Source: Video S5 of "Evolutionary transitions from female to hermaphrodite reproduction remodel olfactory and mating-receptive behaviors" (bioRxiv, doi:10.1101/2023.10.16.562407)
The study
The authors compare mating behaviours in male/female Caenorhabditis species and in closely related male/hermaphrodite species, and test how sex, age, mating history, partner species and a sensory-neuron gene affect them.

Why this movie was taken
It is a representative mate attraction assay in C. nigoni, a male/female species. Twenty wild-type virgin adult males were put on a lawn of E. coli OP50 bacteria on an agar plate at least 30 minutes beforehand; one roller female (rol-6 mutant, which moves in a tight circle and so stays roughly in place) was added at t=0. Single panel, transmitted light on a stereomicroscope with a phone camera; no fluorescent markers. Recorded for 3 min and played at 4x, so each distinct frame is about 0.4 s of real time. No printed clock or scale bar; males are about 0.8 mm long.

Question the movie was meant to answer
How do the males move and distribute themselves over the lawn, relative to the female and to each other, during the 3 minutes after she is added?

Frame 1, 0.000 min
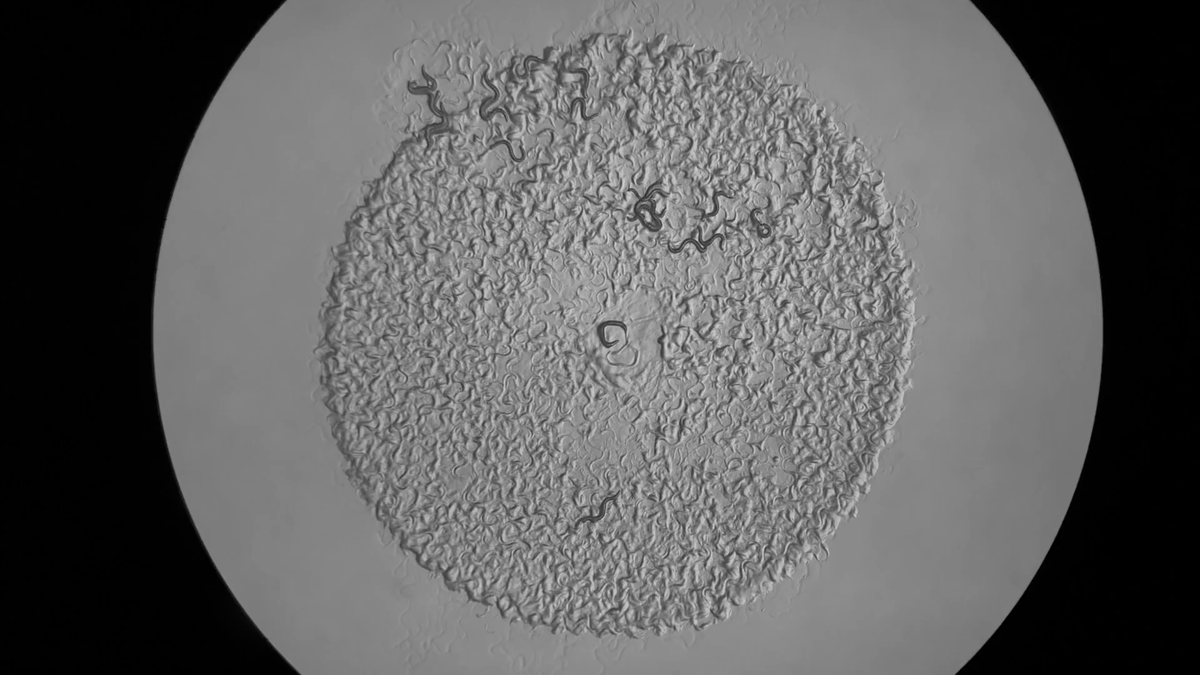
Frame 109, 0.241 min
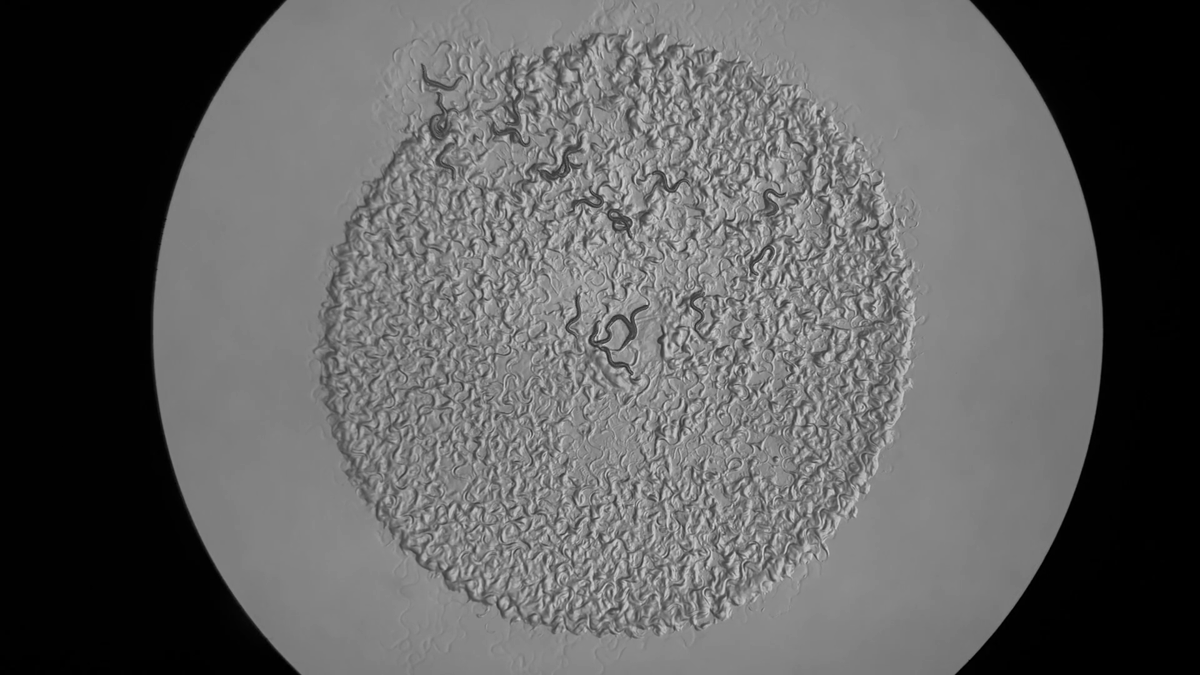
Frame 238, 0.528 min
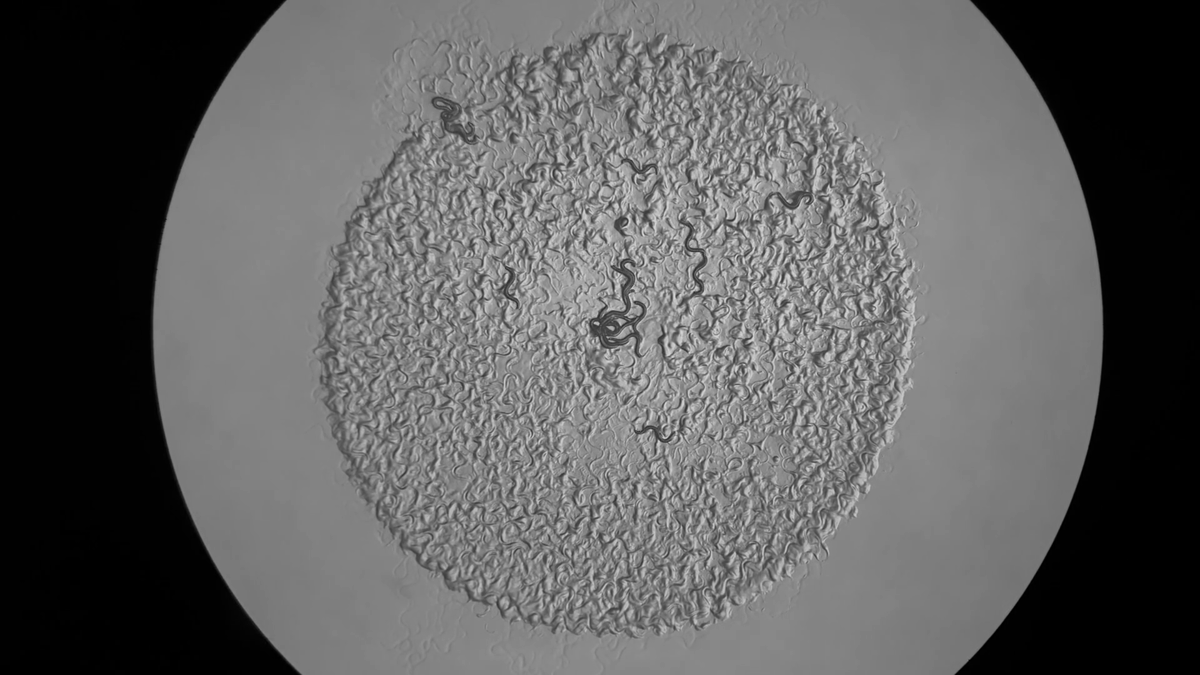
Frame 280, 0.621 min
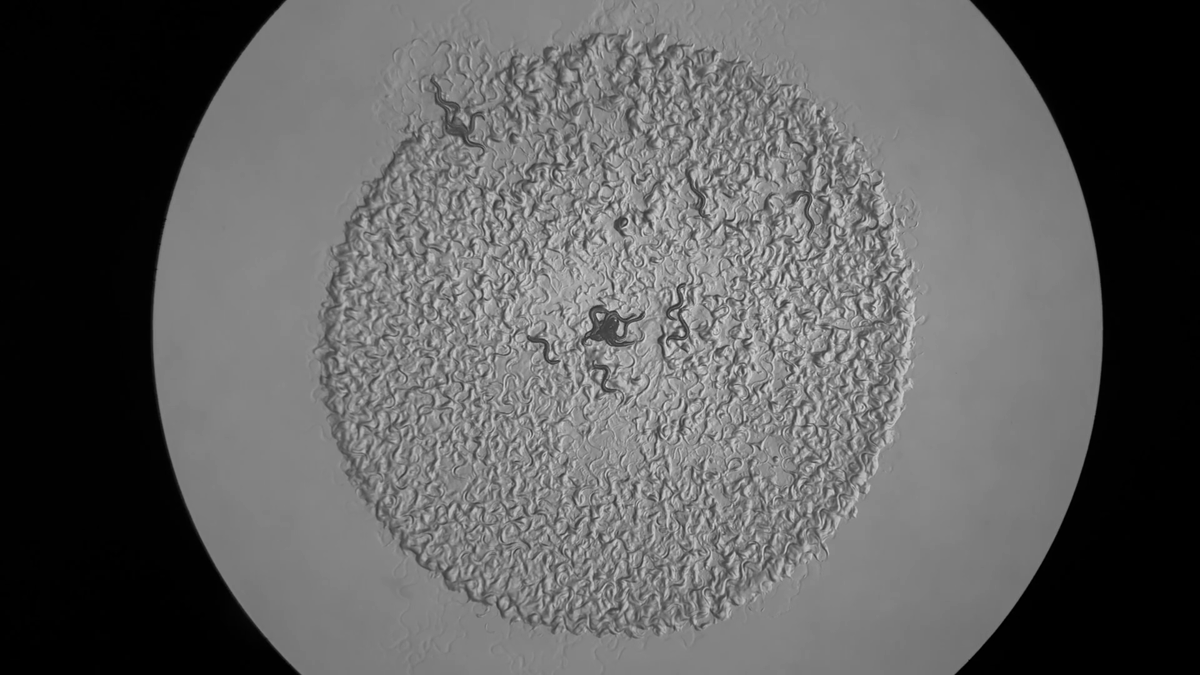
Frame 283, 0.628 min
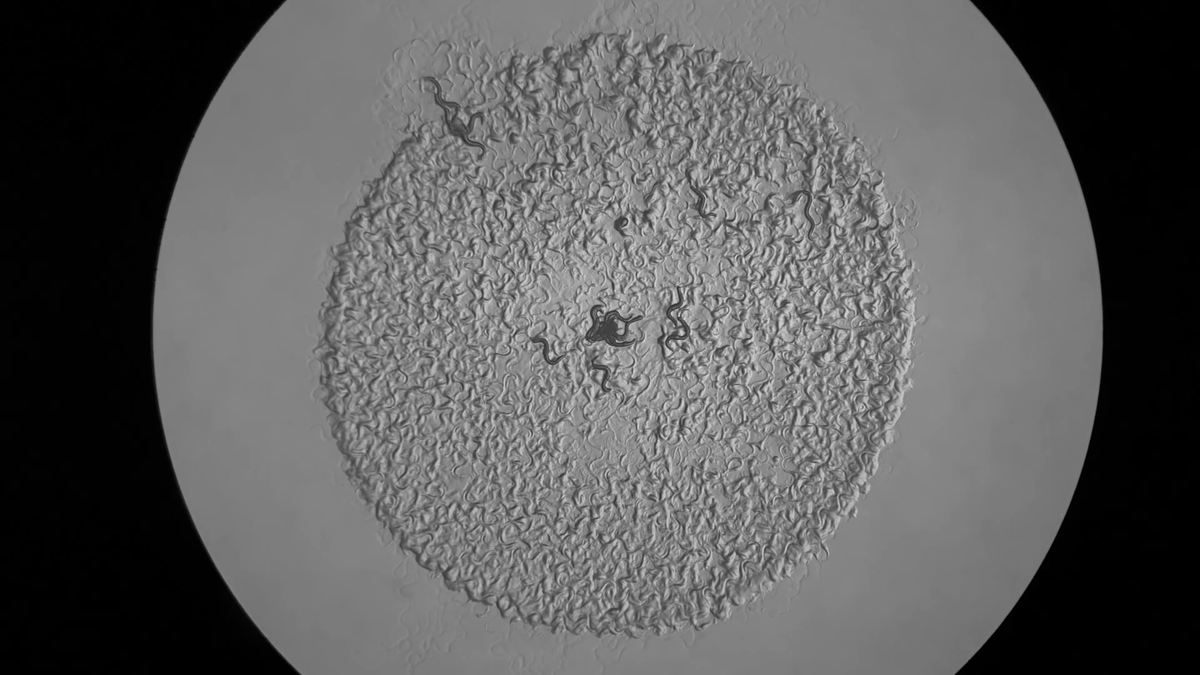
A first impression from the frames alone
Every visible male is recruited to one female, and none is seen to leave. Seen: males start scattered or knotted at the edge, near the centre and on the far side. One remains outside from about 1.5 min, none by about 2.3 min, and no departure follows to 3.0 min. Known: nematode females release volatile attractants, and male tail contact triggers scanning. Inference: a distance cue brings males in, and contact with the female or other males keeps them. The unusual point is the lack of turnover. About 20 males cannot all reach one vulva, yet none gives up, so the group itself may become a trap or a secondary attractant.

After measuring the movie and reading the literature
All twenty males reach one female and stay
In this one movie all 20 male worms crowd around one female within about two minutes and none is seen to leave by three minutes, which is what the paper itself plots; in repeat assays 17 to 20 of 20 males are there at the end.

What holds the males cannot be tested here: no movie removes the female, offers her odour alone, or uses a mating group as bait. What follows is about what is seen.

Twenty virgin Caenorhabditis nigoni males on a bacterial lawn were given one female that circles in place. At the start most lie in the upper half, several tangled in male-male knots, one on the far side. They converge on the female. I aligned and segmented the movie and followed every detached worm. Of 22 tracks that come within 90 px of her, counting the group itself and broken pieces, none goes back out to a free position, and the number of detached worms never rises after frame 511. The last male coils beside the group, then touches it at about 2.0 min. From 1.9 min to the end 0 of 165 frames contain a detached worm; the same measure finds one in 75 of 75 frames at 0.8-1.3 min. Before frame 511 tracks break where worms overlap, so there I rely on viewing every 15th frame, with no departure seen. A dark curl left outside is a lawn ruffle, not a male. Exchange inside the ball is hidden.

In the mirror movie, 20 females with one male, at least one female touches the group and leaves, so a departure can be seen in this type of recording. One movie per sex does not establish a sex difference.

The paper already reports the result. Figure 2D plots the males in contact every 10 s, 20 of 20 from 130 s on. Wild-type replicates in Figures 4, S2 and S3 end at 17-20 of 20. Thus "every male" holds for this movie and many assays, not all, and an endpoint does not say whether a missing male left or never came. Males lacking odr-7 function rarely gather, and a male target gathers almost nobody (Fig 2F).

The interpretation is partly supported. Recruitment by a female cue needing odr-7 is shown in the paper; contact retention is plausible but untested. The trap or second-attractant idea has little support: single males do not attract males, and knots come apart as males go to the female. For it stand only the male knots and an uneven arrival rate, and a large group has not been tested. Pheromone adaptation reported in C. elegans mildly opposes odour alone as the holding cue. A naive upper limit is 0.065 departures per male-minute, from one non-independent group over a short time. The finding is real, ordinary for this assay and already plotted; only a separate departure score would be new, a minor addition.

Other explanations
1) The male group is a secondary attractant: about 7%. For: males knot with each other; arrival per head is uneven, 0.05-0.6 per 10 s, and later values are higher than the first. Against: a male target with 20 males gathers about 0 (Fig 2F); uneven arrival also fits release of knots and different distances. Fig 2F does not test a large mating group. 2) Mechanical trap: about 5%. For: tight ball, no exit in 1 movie. Against: male knots come apart, bodies at the rim stay active. 3) Gathering at the disturbed transfer site: about 2%; against: Fig 2F and odr-7 males. 4) Departures start after 3 min: compatible with the best explanation, untested. 5) Artefact of segmentation: about 1%; positive control in a check, rise test in a check, ruffle check in a check.

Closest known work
Nearest: the source preprint 10.1101/2023.10.16.562407 (opened): same assay, same count and male-target control; left as new is only an explicit departure score for one movie. PMC13013886 (passages opened): C. elegans males navigate to volatile pheromone with SRD-1 in AWA and PHD; same kind of cue, other species, no live female with a male group in the passages read. PMC12892764 (passages opened): one chemical (2CH) retains C. elegans males at the exposure site while natural pheromone or cyclohexyl acetate exposure gives adaptation; adaptation would favour leaving, so it mildly opposes persistent odour alone as what holds males here. PMC4455605 and PMC9838211 (keyword passages only): no clustering passage found. PMC5728554 (abstract only): C. remanei and C. elegans males prefer virgin-female odour without contact.

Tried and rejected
Counting males inside the ball by dark area: rejected, area falls as it compacts. Dark curl near x 620, y 223 as a male that never joined: lawn ruffle. Small tracks 45-120 px out lasting to 3 min in the first plot: lawn fragments, removed by size limit. The male crossing at 100-150 px at frames 109-259 as a departure: it had not touched the group. Mechanical trapping: disfavoured, knots undo themselves. Sex difference in departure rate: not claimed, one movie per sex.

